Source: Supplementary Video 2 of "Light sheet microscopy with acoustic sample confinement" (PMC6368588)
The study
The authors build an ultrasound trap into a compact light sheet fluorescence microscope, so that living embryos and larvae are held in fluid without agarose or other contact, and test it on amphioxus, ascidians and zebrafish.

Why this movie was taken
It is a time-lapse of mid-gastrula stage amphioxus (Branchiostoma lanceolatum) embryos held in the acoustic trap, each still inside its chorion (fertilization envelope). No drug or genetic change is described. According to the Methods, amphioxus embryos were stained with Alexa Fluor 555-conjugated wheat germ agglutinin (WGA), a membrane stain; it is shown here in greyscale, brighter meaning more signal. Single panel with two adjacent samples, the left one cut off by the frame edge. The printed clock runs from 00:01 to 01:40 over 100 frames, one unit per frame; whether this is min:s or h:min is not stated. Scale bar 50 µm. The movie was identified from its file number and caption; a later movie also shows several trapped embryos together.

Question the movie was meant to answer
While held in the acoustic trap, do the embryos and their chorions change position or orientation over time, and if so how?

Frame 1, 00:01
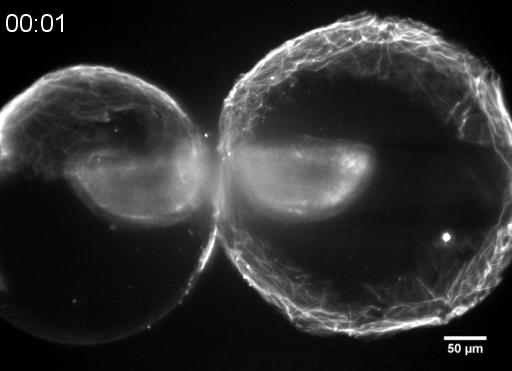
Each amphioxus embryo is developing inside its chorion, the glycoprotein envelope that lifts off the egg at fertilization and leaves a wide fluid-filled perivitelline space. WGA binds N-acetylglucosamine and sialic acid residues, so it marks both the fibrous meshwork of the chorion and the embryo's cell surfaces. By mid-gastrula, the vegetal plate has normally folded in against the animal ectoderm, turning a hollow ball into a two-layered cup that opens at the blastopore. Both embryos here, roughly 170 µm across, have one rounded and one flatter face, which fits such a cup seen from the side, with the flat face probably the blastopore side. A dimmer rim follows the curved side of the right embryo, perhaps its outer layer, but the layers are not clearly resolved and an oblique or partial section could also give this outline.

The acoustic trap pushes on the samples without contact, but a held chorion does not guarantee a held embryo, because the embryo is free to shift in its fluid. In amphioxus, the ectoderm grows cilia that spin the embryo inside its envelope only after gastrulation (PMC8174843), so strong ciliary turning is not expected at this stage. The movie therefore tests chorion and embryo separately. At the start the two chorions touch, perhaps drawn together by the sound field, and each embryo lies off-centre, near that contact. A single frame cannot show whether either is moving.

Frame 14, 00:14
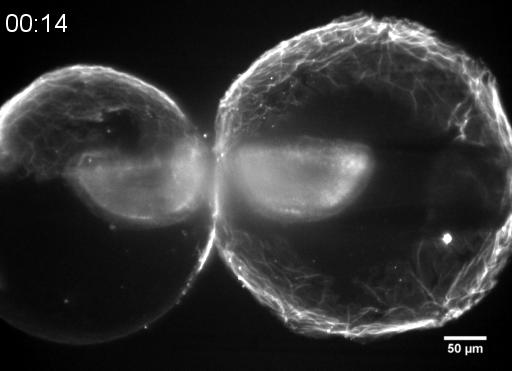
Both chorions are moving around embryos that stay almost still, so shell and embryo are already behaving as separate bodies. The pair rests for the first four clock units; then both shells set off together and travel at about 1 µm per unit. WGA-positive specks on the right chorion, just below the contact, move about 9 µm toward its neighbour. On the left sample, specks well inside the outline shift by about 10 µm, while one on the lower rim moves 3-4 µm and the outline barely shifts. That pattern fits a slow roll about an axis in the image plane, with the side of the shell in view sweeping sideways. Fresh fibres appearing within the right chorion suggest that different parts of its wall are entering the light sheet, though a small drift in depth could do the same.

The embryos keep their outlines and tilt, the left moving less than 1 µm and the right tip 1-2 µm, which suggests that the perivitelline fluid passes little of the roll to them. Gentle acoustic streaming or torque probably drives the chorions. Cilia are an unlikely cause, because two separate shells start moving in the same few units; a steady outline alone would not exclude spin of a nearly symmetric gastrula about its own axis. No change in gastrula shape is evident.

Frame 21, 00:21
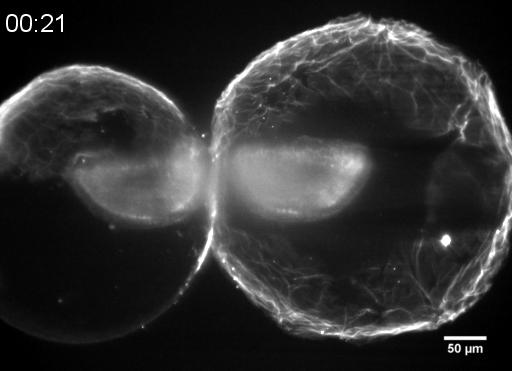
The chorions keep rolling and speed up, while the gastrulae hold their tilt, so the two still move as separate bodies. On the left chorion, WGA-marked specks well inside the outline advance about 7 µm away from the neighbour, including one passing in front of the embryo, while the embryo's curved edge beneath stays put. That is about 1 µm per clock unit, against 0.75 before, and the fastest steps, above 1 µm each, cluster around 00:19. The rim speck again lags, at about half the distance, supporting the roll suggested earlier.

The right chorion's specks near its lower wall move about 7 µm along the rim toward the contact, in the same burst. More fibres come into view under its upper wall, and a faint rounded patch strengthens on the far side, so new wall is probably entering the light sheet by roll, depth drift or both. The contact itself shifts about 2 to 4 µm, and the right embryo moves about 3 µm without obvious turning; its sample is probably drifting slightly as a whole.

A push felt by both shells at once fits acoustic streaming or torque acting on the pair, but its strength is evidently not constant. Neither gastrula changes shape, and nothing suggests ciliary spinning.

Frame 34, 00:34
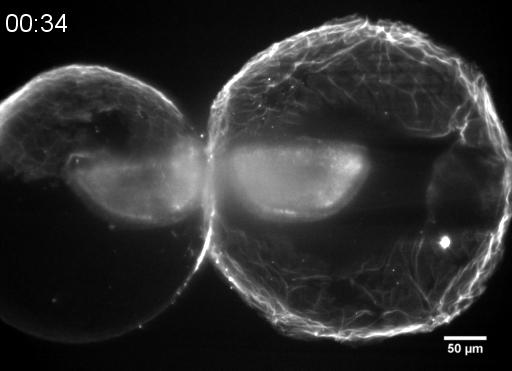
The right chorion and its gastrula move the same way, but the shell goes further: its contact wall advances about 4 µm toward the neighbour, its far wall follows by about 5 µm and its lower rim specks move about 7 µm, while the embryo drifts only 2-4 µm without obvious turning. Shell and embryo are thus drifting together in part, with the fluid-filled perivitelline space probably letting the envelope slide ahead of the embryo.

The left chorion keeps its slow roll, with a WGA-positive speck well inside the outline moving about 7 µm away from the contact and a lower rim speck roughly half as far, while the embryo's lower edge holds its place. The motion is uneven in time: both shells slow almost to a stop by 00:29, then cover about 4 µm together between 00:30 and 00:34. This second shared burst comes about 13 units after the one near 00:19.

On the far side of the right chorion, a fibre running from a bright knot gradually lengthens and the rounded patch below gains a clearer outline. Existing wall is probably entering the light sheet, rather than new matrix forming. Bursts shared by two separate shells point to a common outside push, such as streaming or torque that varies over time. Neither gastrula visibly changes shape.

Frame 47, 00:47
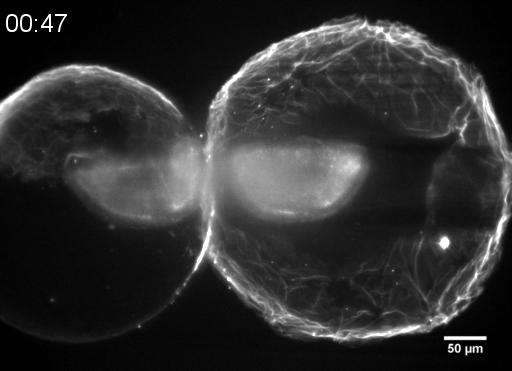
Both chorions pause and then advance in a short burst, so their motion is slower overall but pulsed. From about 00:36 to 00:42 the shells stand still or slip back by less than 1 µm; from 00:42 to 00:46 they move about 2 µm. On the left chorion, the WGA-marked speck well inside the outline gains only 2-3 µm away from the contact over the whole interval, against about 7 µm over the previous, equally long one. Its lower rim speck shifts about 1 µm, still roughly half, as a roll predicts. The right chorion's specks just below the contact gain 2-3 µm in the same burst, its contact and far walls 1-2 µm, and a few specks sharpening along its rim suggest that a little wall is still entering the light sheet.

This is the third burst about 13 units apart, and it is shared by both shells. A rhythm common to the pair probably comes from outside them, for example from periodic change in the sound field, the fluid or the temperature, on top of a drift that is dying down. Nothing here identifies the source.

Both gastrulae keep their tilt and outline, shifting no more than 1 to 2 µm, with no sign of ciliary spinning. Because the clock unit is unknown, their unchanged shape does not tell us whether gastrulation has stalled.

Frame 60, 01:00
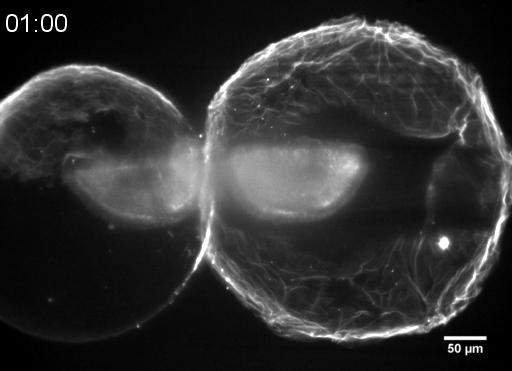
The trapped shells rest, slip back slightly and then take another short step, so they are near rest only between bursts. From 00:47 to 00:55 the left chorion's WGA-marked inner speck drifts back toward the contact by just under 1 µm; by 01:00 it has gone about 3 µm the other way, a net gain of 2-3 µm. Its lower rim speck gains 1 to 2 µm. The right chorion's specks just below the contact do the same, with a net gain of 2-3 µm toward the neighbour, while the bright particle near its far side shifts 1 µm or less.

The net gain matches the last interval, so the slowing has levelled off, and the burst again comes about 13 units after the one before. The small back-slips suggest a push that weakens or briefly reverses, rather than a simple approach to a resting position.

The right gastrula moves about 2 µm with its shell and the left about 1 µm or less, and both keep their tilt and outline. The fibre pattern of the right chorion is nearly unchanged, so little new wall is entering the light sheet there. Nothing suggests ciliary spinning.

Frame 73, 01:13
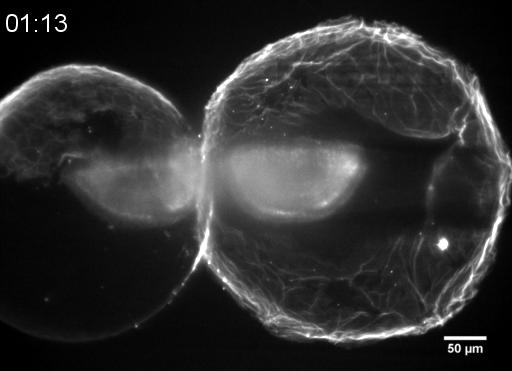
Both chorions make a larger step in this interval, so the pair has not come to rest. The left chorion's WGA-marked inner speck moves 4-5 µm away from the contact, a fold and a speck in the wall above the embryo move nearly as far, and the lower rim speck only about 2 µm, while the embryo's curved lower edge stays nearly put. That gap again favours roll over drift of the whole sample.

The right chorion keeps pace: its specks just below the contact and its lower wall move 4-5 µm toward the neighbour and its contact wall 2-4 µm. Its bright particle and knot near the far side move only about 1 µm and the far-side fibres barely change. Within the right shell, then, marks near the contact travel much further than those on the far side, which fits roll or deformation rather than a rigid shift.

Most of the motion, about 3 µm, falls between 01:08 and 01:12, one more shared burst about 13 units after the last, with a slow creep before it in place of the earlier back-slip. The right gastrula follows by about 2 µm. Both gastrulae keep their tilt and outline, with no sign of ciliary spinning.

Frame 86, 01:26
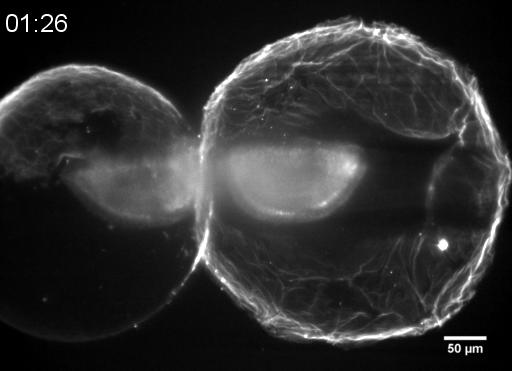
The pair stands still for most of this interval and then takes one small step together. The left chorion's WGA-marked inner speck hardly moves until about 01:21, then advances about 2 µm away from the contact. The fold and speck above the embryo follow by 1-2 µm and the lower rim speck by about 1 µm, an order that still suits a slight roll, though the differences are small.

The right chorion is not fixed either: its specks just below the contact and its lower wall advance 2-3 µm toward the neighbour in the same step. Its upper contact wall, far-side fibres and bright particle stay within about 1 µm, and no new wall clearly enters the light sheet.

The step again comes about 13 units after the last, so the slower and faster intervals reflect a repeating pulse whose size varies. Stick and slip at the contact could help shape such steps, but a regular rhythm shared across both shells fits a varying outside push better. Both gastrulae keep their position within about 1 µm, and their tilt and outline.

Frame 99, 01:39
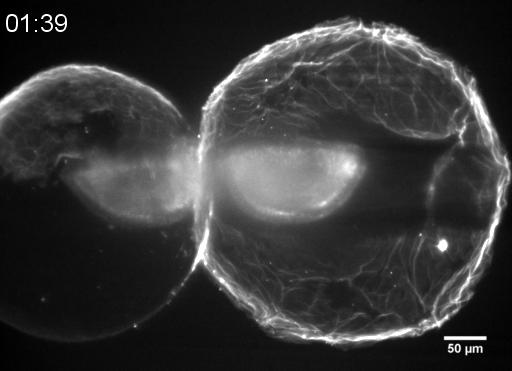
Both chorions again pause, slip back by about half a micrometre and then step forward about 2 µm between 01:35 and 01:38. The left chorion's WGA-marked inner speck, and the fold and speck above its embryo, gain about 2 µm net away from the contact, while the lower rim speck gains less than 1 µm. The right chorion's specks just below the contact gain about 2 µm toward the neighbour in the same step; its upper contact wall, far-side fibres and bright particle hold within about 1 µm, and no new wall clearly enters the light sheet.

Over the movie, then, the trap kept the pair in contact, but the shells reoriented slowly, fastest early on, and the right outline drifted about 20 µm toward its neighbour. The motion came in bursts roughly 13 units apart, shared by both shells and more weakly by the right gastrula. The gastrulae kept their tilt, probably because the perivitelline fluid only weakly couples them to their envelopes. A weak acoustic torque or streaming that varies over time remains the likeliest driver, but this movie does not record it. Neither gastrula showed clear ciliary spinning or a visible change of shape.

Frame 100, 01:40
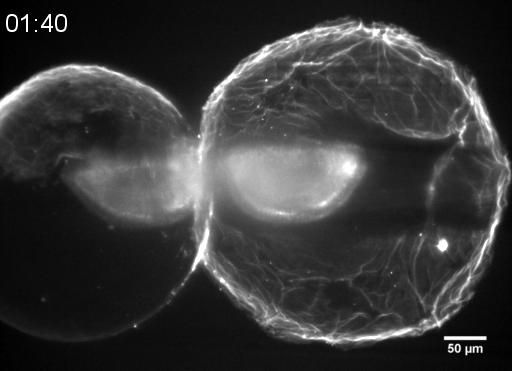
Neither chorion nor gastrula moves detectably over this single clock unit. The left chorion's WGA-marked specks and fold, the contact wall, the right chorion's fibres and bright particle, and both embryo outlines all keep their places to within about 0.3 µm. Fibres look slightly brighter across the field without shifting, so this is an image-quality change rather than new wall entering the light sheet or new matrix.

This fits the rhythm seen before, in which a burst is followed by several units of rest: the last step ended about 01:38. The stillness therefore does not show that the roll has stopped, but it rules out a sudden slip at the contact or a rapid turn of either embryo in this step. The movie ends with the pair in contact and the gastrulae keeping their tilt inside shells that had slowly reoriented. Without an untrapped comparison, acoustic forcing remains a probable, untested cause.

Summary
Each gastrula floats in perivitelline fluid inside its chorion, so an acoustic trap can hold the envelope without fixing the embryo. WGA marks the chorion's fibres and the embryo's surface, so the two can be followed separately. The chorions touch throughout. From 00:01 to 01:40 the left chorion's inner speck, and the fold above its embryo, travel about 37 µm away from the contact. The lower rim speck moves about 16 µm and the left gastrula only about 4 µm. Slow chorion roll plus slight drift fits this. The speck covers about 17 µm by 00:21, 12 µm more by 01:00, and about 2 µm after 01:26. The motion is pulsed: after four still units, both chorions advance in bursts about 13 units apart, pausing or slipping slightly back between them. The right gastrula shares this rhythm more weakly and drifts about 13 µm in total. The right contact wall advances about 20 µm, more than the left rim gives way (5-14 µm), so the shells press together or overlap in projection. Neither gastrula visibly changes stage. Acoustic torque or streaming is probable but untested.

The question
Partly answered. Both chorions change position and probably orientation, fastest early (24 of 37 µm by 00:34), then slow, with small steps to the end. On the left, inner marks outrun the rim; if they lie on the wall, the chorion rolled by roughly 10-15°. On the right, the outline shifts about 20-25 µm toward its neighbour and the lower wall up to 35 µm, while the bright knot on its far side moves only about 8 µm, along the wall rather than toward the neighbour. New fibres appear by 00:34, suggesting roll, depth drift or both. The embryos keep their tilt: the left stays nearly in place and the right drifts about 13 µm, though marks within it move by 9 to 22 µm, so slight turning about its own axis is possible. In the study's video of several trapped embryos, one chorion turns fully about every 39 clock units, far faster than here if the units match. A single plane, an unstated clock unit and no untrapped control leave depth motion, true speed and cause open.

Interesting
1. Both chorions and the right gastrula step forward together about every 13 units. Ciliary beating is unlikely to synchronise two separate shells, and amphioxus cilia normally spin the embryo only after gastrulation (PMC8174843), so a periodic outside push, from the sound field, fluid or temperature, is more likely (moderate confidence). Record drive power and temperature, and image with the sound off and with inert beads.

2. Both gastrulae lie near the contact with flat faces turned the same way. Gravity or acoustic force inside the chorion might orient them, or it may be chance (low confidence). In the study's other amphioxus videos the flat face points one way in two and the opposite way in one, so no single rule is evident. Image many embryos with the sound off, on, and with the trap rotated relative to gravity.

3. One corner of the right gastrula carries a WGA-bright patch that becomes more compact by 01:26 and 01:40. It could be a blastopore lip seen edge-on or locally glycan-rich cells, though changing focus or slight turning is equally likely (low confidence). Combine a nuclear label with volumetric imaging and a blastopore marker.

